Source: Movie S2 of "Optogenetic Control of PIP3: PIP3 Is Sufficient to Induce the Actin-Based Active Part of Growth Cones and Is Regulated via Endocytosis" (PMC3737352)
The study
The authors observe the signalling lipid PIP3 in cultured hippocampal neurons from E16.5 mouse embryos, and in other experiments use a blue-light PI3K photoswitch to make PIP3 at chosen places.

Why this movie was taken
It is part of the observation of endogenous PIP3 in whole neurons around the time of axon formation, when a cell with several short neurites develops one axon. No photoswitch, drug or added factor is described for it. One living neuron is shown twice, side by side. Left, "AktPH": AktPH-mCherry, a PIP3-binding domain, in pseudo-colour; the reporter is also present unbound in cytoplasm, so raw brightness is not PIP3 alone. Right, "K381": K381-EGFP, a truncated kinesin used as an early axonal marker, in green. The printed numbers identify individual neurites. Cell debris is marked in the matching still figure. Confocal fluorescence, one image per minute; the printed clock runs from 0 to 127 min. No scale bar is visible in the frames supplied.

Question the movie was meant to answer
How do the levels and locations of the two markers, and the neurites themselves, behave over time, and is there any relation between them?

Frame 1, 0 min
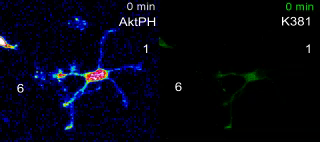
This embryonic hippocampal neuron has put out several slim neurites of similar rank, apparently the stage before one of them becomes the axon. Each neurite is a microtubule-cored process tipped by an actin-driven growth cone. At the membrane, PI3K makes PIP3 and phosphatases such as PTEN remove it; in other work PIP3 recruits Akt and Rac activators that promote actin protrusion. K381, a motor without its cargo tail, walks toward microtubule plus ends and collects in neurites whose tracks suit it. In other cultured neurons such motors switch between neurites before settling in the axon. The movie asks whether PIP3, K381 and neurite growth rise and fall together.

At the start the cell is already uneven. AktPH is strong in the soma, where thick cytoplasm holds much unbound probe, so this need not mean high PIP3. More telling are tips brighter than their own shafts: the spread growth cone of neurite 6, with short side projections, and the two tips on the lower-left side. K381 favours the same side, lighting neurite 6 and the longer lower-left process to its end, while neurite 1 and the upper neurite are nearly empty. Both markers could partly reflect larger tip volume, and one frame cannot show whether this bias lasts.

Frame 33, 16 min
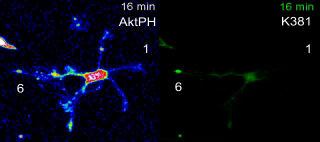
Neurite 6 has made a fast growth run and is now gathering K381 at its end, pulling ahead of its siblings. It roughly doubled its length in the first 10 min, passing through stationary dots that are probably debris, then nearly stalled as its tip shrank to a compact knob. That knob is now the brightest K381 spot in the cell, above the soma, although AktPH remains far brighter in the soma. Simple tip volume therefore cannot explain it; the motor is probably being delivered along plus-end-out tracks faster than it leaves. The longer lower-left neurite still holds K381 at its tip, but from 8 to 16 min that signal falls by about half while neurite 6's triples, as if the two share one pool of motor.

AktPH was strongest at neurite 6's tip before the run and weaker as it advanced. By 13 min the proximal shaft swells and brightens, and by 16 min a bright patch lies farther out, perhaps an actin-rich wave carrying PIP3, membrane and cytoplasm outward. K381 brightens faintly with it, which could be motor entering with the wave, as reported in other hippocampal neurons (PMC4805541), or just the thicker shaft.

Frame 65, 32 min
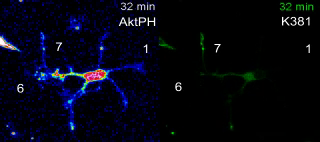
The neuron has replaced neurite 6's leading tip with a side branch, neurite 7. The patch seen on the shaft at 16 min travelled outward, spread sideways among the debris dots by 18–21 min, and by 23 min neurite 7 had sprouted from that spot. This fits a wave bringing actin, membrane and perhaps PIP3, although swelling alone would also brighten AktPH. K381 sits in the swelling from about 18–19 min, forks with it at 22 min and fills the branch by 23–24 min, so motor, and probably microtubules, were there before the branch formed.

At 23–24 min the K381-lit track bends into neurite 7 and its thread to neurite 6's tip nearly disappears. Neurite 6's end beyond the branch, which had stayed put until then, breaks into beads and withdraws, and is gone by 32 min as neurite 7 lengthens and gathers K381. Loss of supply to the old tip is a likely reason, though not proven. Its lead was thus temporary, and its K381 knob was probably motor stranded in a failing tip rather than a sign of success.

A second AktPH-rich swelling built up near the soma from 21 min and has now moved out, nearing the branch point. Neurite 1 is little changed.

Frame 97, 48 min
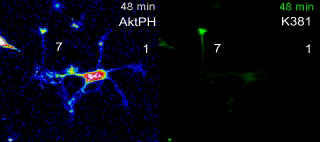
Neurite 7 has largely stopped lengthening and become the cell's main K381 destination. From about 36 min its thin tip is a compact, restless growth cone rich in both AktPH and K381, while K381 in the soma falls to about half its starting level. The neighbouring cell keeps its K381 and this cell's total hardly changes, so the motor has been moved into neurite 7 rather than bleached. Neurite 6 also stalled with a K381-rich knob, so this is no proof of commitment; but neurite 7's tip holds strong AktPH too, perhaps from PIP3, perhaps from extra volume.

The second swelling, bright in both AktPH and K381 at 33 min, reached neurite 7's base by 34 min, shortly before the tip brightened. It may have supplied the tip, but its passage along the branch is not visible.

A side spur nearer the soma grew into a ruffled, AktPH-rich knob with little K381, suggesting local actin protrusion without many suitable microtubules. Another swelling left this region at 37–40 min, sprouting side processes as it edged outward. The longer lower-left neurite has shortened since about 42 min and loses most of its tip K381 by 48 min, giving up its share as neurite 7's grows.

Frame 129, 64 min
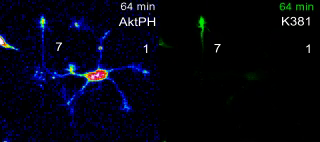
Neurite 7 has resumed growing, so the stall at 48 min was only a pause. Its growth cone repeatedly spreads and narrows while creeping away from the soma, making the branch nearly a third longer, with no AktPH swelling seen to enter it meanwhile. K381 fills this tip and the distal shaft while soma K381 drops to about a fifth of its starting level; the neighbouring cell loses little, so continued motor delivery and retention are likely. Unlike neurite 6's knob, this accumulation now accompanies an advancing tip. A weak K381 remnant stays in the lower-left processes.

AktPH is less selective. In the upper neurite, a patch brightens just beyond the bead at 50–53 min, moves to the tip with only a trace of K381, then fades; at 62–63 min this neurite forks, sending a thin arm toward the nearby free fragment. The spur near the soma extends and flares by 53 min, then shortens to a knob, still K381-poor. Local PIP3 and actin bursts, or simply swelling, could explain both. The lower-right neurite and neurite 1 also gain brighter tips late on. AktPH enrichment therefore seems insufficient for K381 accumulation.

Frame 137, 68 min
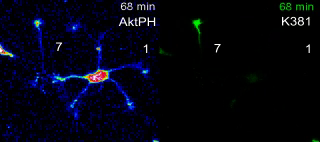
The spur near the soma appears to have launched another outward-moving swelling. It flares into a broad AktPH-rich ruffle at 65 min, thins at 66 min, and returns as a knob slightly farther out at 67 min. By 68 min it is gone as a side process, while an elongated AktPH patch lies along the shaft farther out, short of neurite 7's base. The spur has held one place on the shaft since the start while earlier swellings left from it, so it is probably a standing, actin-driven protrusion site where waves begin; this time the site itself seems to move off as the wave. PIP3, folded membrane or added volume could each explain its brightness. K381 does not visibly join it, but the soma and proximal shaft now hold so little K381 that this says little about whether waves can carry the motor.

Neurite 7's growth cone spreads, narrows, bends and compacts within these minutes while keeping both markers. The whole field shifts at 68 min, and once that is allowed for the tip has gained almost nothing. The upper neurite's thin arm now reaches the nearby fragment as a faint thread.

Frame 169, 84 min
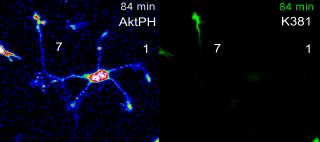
The swelling launched near the soma has apparently run the length of neurite 7, and the growth cone surges soon afterwards. The AktPH patch nears the branch point at 70 min and turns the corner into neurite 7 by 73 min. A small side protrusion appears mid-shaft at 76 min and a bright stretch lies nearer the tip at 78 min, about where the same wave should be if it kept its pace. Earlier swellings could not be followed along the branch.

The growth cone had mostly been reaching sideways; between 82 and 84 min it pushes a new lobe outward. Arriving actin and membrane could drive this, perhaps with PIP3, but one sequence cannot prove cause. K381 shows no travelling pulse, yet fills the new lobe and also keeps a thin side process where the sideways reach had been, so motor-bearing tracks probably enter the lobe while the old direction is not fully given up. A bright AktPH body beside the tip at 84 min has left the tip a minute later and is probably drifting debris.

Neurite 1's tip brightens in AktPH and lengthens along a curve, and the lower-right tip at times nearly matches neurite 7's AktPH. Both hold at most traces of K381, so neither bright AktPH nor modest growth requires the motor.

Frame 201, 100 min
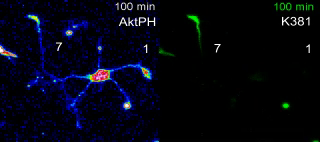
Neurite 1 now produces its own outward-moving swelling, so these waves are not confined to the K381-rich side. Its shaft brightens near the soma at 91 min, a broad, ruffled AktPH patch lies partway along by 92 min, moves outward at 94 min and reaches the distal part by 96–97 min, while the old tip, which had reached out at 92 min, draws back to meet it. By 100 min they form one compact, bright growth cone with no net lengthening yet. In other hippocampal neurons growth cones likewise retract toward an arriving actin wave, merge with it and then advance (PMC5741660). The soma dims meanwhile, so AktPH is concentrated locally, by PIP3 or by added volume; K381 rises only to a trace, far below neurite 7.

Neurite 7's outward push at 84 min did not last: its growth cone turns sideways, shortens by 97 min and reaches sideways again by 100 min. K381 stays throughout, suggesting stable microtubule-based delivery behind a searching actin edge.

The round spot on the lower-right tip is bright in both channels, but the body was free near the upper neurite at 96 min, beside the soma at 97 min and on this neurite by 99 min. It is drifting debris, not K381 entering that neurite, whose own AktPH had faded.

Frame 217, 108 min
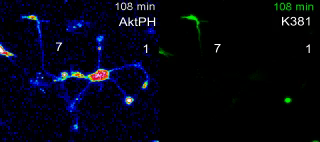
The neuron's K381-rich side is launching new outward-moving swellings, while neurite 1 turns its own wave into a short growth run. Beside the soma, the shaft flares into an AktPH-rich ruffle at 104–105 min, and by 108 min an elongated patch lies farther out. A round body, probably drifting debris, appears to land on the same shaft by 103 min. At 105 min it sits on a short side process and then moves outward at the front of a second swelling. Contact might have stimulated protrusion there, but the body itself adds AktPH signal that is not PIP3.

Neurite 1's growth cone advances along a curve from 100 to 105 min, then narrows and stalls. Growth following the wave's arrival supports delivery of actin and membrane. K381 in this tip roughly doubles, more than in other tips of similar AktPH brightness, so a little motor may have come too, yet it stays below about a twentieth of neurite 7's. The upper neurite's tip also brightens by 108 min.

Neurite 7's growth cone keeps K381 while repeatedly changing direction without clear net growth; the new swellings have not yet reached it.

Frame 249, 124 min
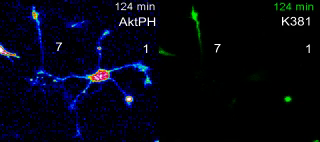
The neuron carries the soma-side swelling out to neurite 7's base while several K381-poor neurites remain active. The AktPH-rich patch throws out side processes at 110 min, advances at roughly half the pace of the wave that reached neurite 7 earlier, forks near the debris at 116–118 min and reaches the corner by 121 min. It then dims and lingers there, with no pulse yet entering neurite 7; some material may have been left in side protrusions. The round body has left the shaft by 110 min, supporting debris; the swelling did not need it to keep moving.

Neurite 7's growth cone swings from sideways to outward. This is more reorientation than lengthening, and because it precedes the swelling's arrival at the base, this swelling cannot have caused it. K381 stays in the tip and distal shaft.

Neurite 1 loses its trace of K381 by about 115 min and apparently starts another wave: AktPH brightens and spreads at its bend by 121 min and lies closer to the tip by 124 min. The upper neurite hooks sideways and lengthens, and the longer lower-left one regrows slightly, both without visible tip K381. Modest growth therefore does not require detectable K381 enrichment.

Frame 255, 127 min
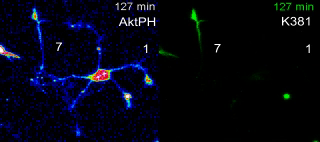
The neuron ends the movie with K381 still concentrated in neurite 7, while AktPH activity continues across several neurites. Neurite 1 completes its wave: AktPH leaves the bend and gathers in a compact, bright tip by 125–126 min, without clear lengthening and with at most a trace of K381. The upper neurite drops its hook, forks at 125 min and favours the opposite arm, which joins the nearby free fragment in an arch by 126 min. It had sent a thinner arm the same way at 62–69 min, so this is a repeated contact. Rapid actin-driven protrusion probably made it, but some of that apparent length may belong to the fragment.

At neurite 7's base, the lingering AktPH swelling now edges into the first part of the branch. The growth cone stays in place and puts out a thin, K381-containing side process.

The lower-right neurite extends past the round body, yet K381 stays with the body, again suggesting debris. Overall, AktPH waves are widespread and only sometimes followed by growth. K381 is far more selective: the soma keeps roughly a tenth of its starting signal while neurite 7 holds nearly all the rest. Axon commitment remains unproven.

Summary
This embryonic hippocampal neuron combines mobile, protrusive activity along its neurites with selective kinesin-motor accumulation. At 0 min K381 already favours neurite 6 and the longer lower-left neurite. Neurite 6 runs outward within 10 min, stalls with a K381-rich knob, then withdraws by 32 min. Meanwhile an AktPH-rich swelling spreads on its shaft, K381 enters it by 18–19 min, and neurite 7 sprouts there by 23 min. Neurite 7 becomes the main K381 destination by 48 min, pauses, and grows by nearly a third by 64 min. Its growth cone then mostly searches and reorients, with an outward push at 82–84 min. Soma K381 falls about eightfold, yet the cell's total hardly changes and the neighbouring cell keeps its signal, so the motor is relocated rather than bleached.

AktPH-rich swellings repeatedly leave the shaft near the soma; one launched at 65–68 min appears to travel through neurite 7. Neurite 1 makes waves too (91–100 and 121–126 min), the first followed by brief growth. These resemble the actin waves of other hippocampal neurons, which widen the shaft and let kinesin-1 enter (PMC4805541). Here the early swellings brighten in K381 as well; later ones barely do, when little motor is left near the soma.

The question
The movie answers partly. The neurites' behaviour is clear: AktPH brightens transiently in several neurites, whereas K381 concentrates persistently in neurite 7 (48, 68, 108 and 127 min). The markers overlap in that tip, but AktPH-bright neurite 1 holds only a trace of K381 at 108 and 127 min, and the lower-right tip almost none at 81 min, so AktPH enrichment is not sufficient for K381 accumulation. Growth sometimes follows AktPH arrival (23, 82–84 and 100–105 min), but not always, and neurite 7 also grows at 48–64 min with no swelling seen entering it. K381 enrichment does not guarantee survival either, as neurite 6 showed. Unbound probe and volume leave PIP3 itself uncertain; with one cell and no perturbation, cause and final axon identity remain open.

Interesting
1. Neurite 7 arises where a swelling spreads, while neurite 6's distal end withdraws (21–32 min). K381 bends into the new branch at 23–24 min, as the thread to the old tip fades. The wave may seed a branch that competes with its parent tip. The sequence is fairly clear, the cause uncertain. Image actin and microtubules together, and block Arp2/3 locally or sever the new branch early.

2. Swellings arise repeatedly near the soma, several from one spur that holds its place until 66 min, and also in neurite 1, whose tip draws back to meet the wave. This suggests shafts can support self-propagating actin activity. I am confident of the movement, less so of its PIP3 content. Compare AktPH with a non-binding mutant and a volume marker, then inhibit PI3K or actin assembly.

3. K381 persists in neurite 7 as its growth cone changes direction, while draining from the soma and other neurites. Stable tracks may retain the motor independently of edge behaviour; in other neurons, backward flow of the microtubule network keeps kinesin-1 out of most neurites (PMC9635826). I am confident of the redistribution, less of its mechanism. Photobleach the tip to measure recovery, track microtubule flow and polarity, and follow the cell until axon markers identify its axon.

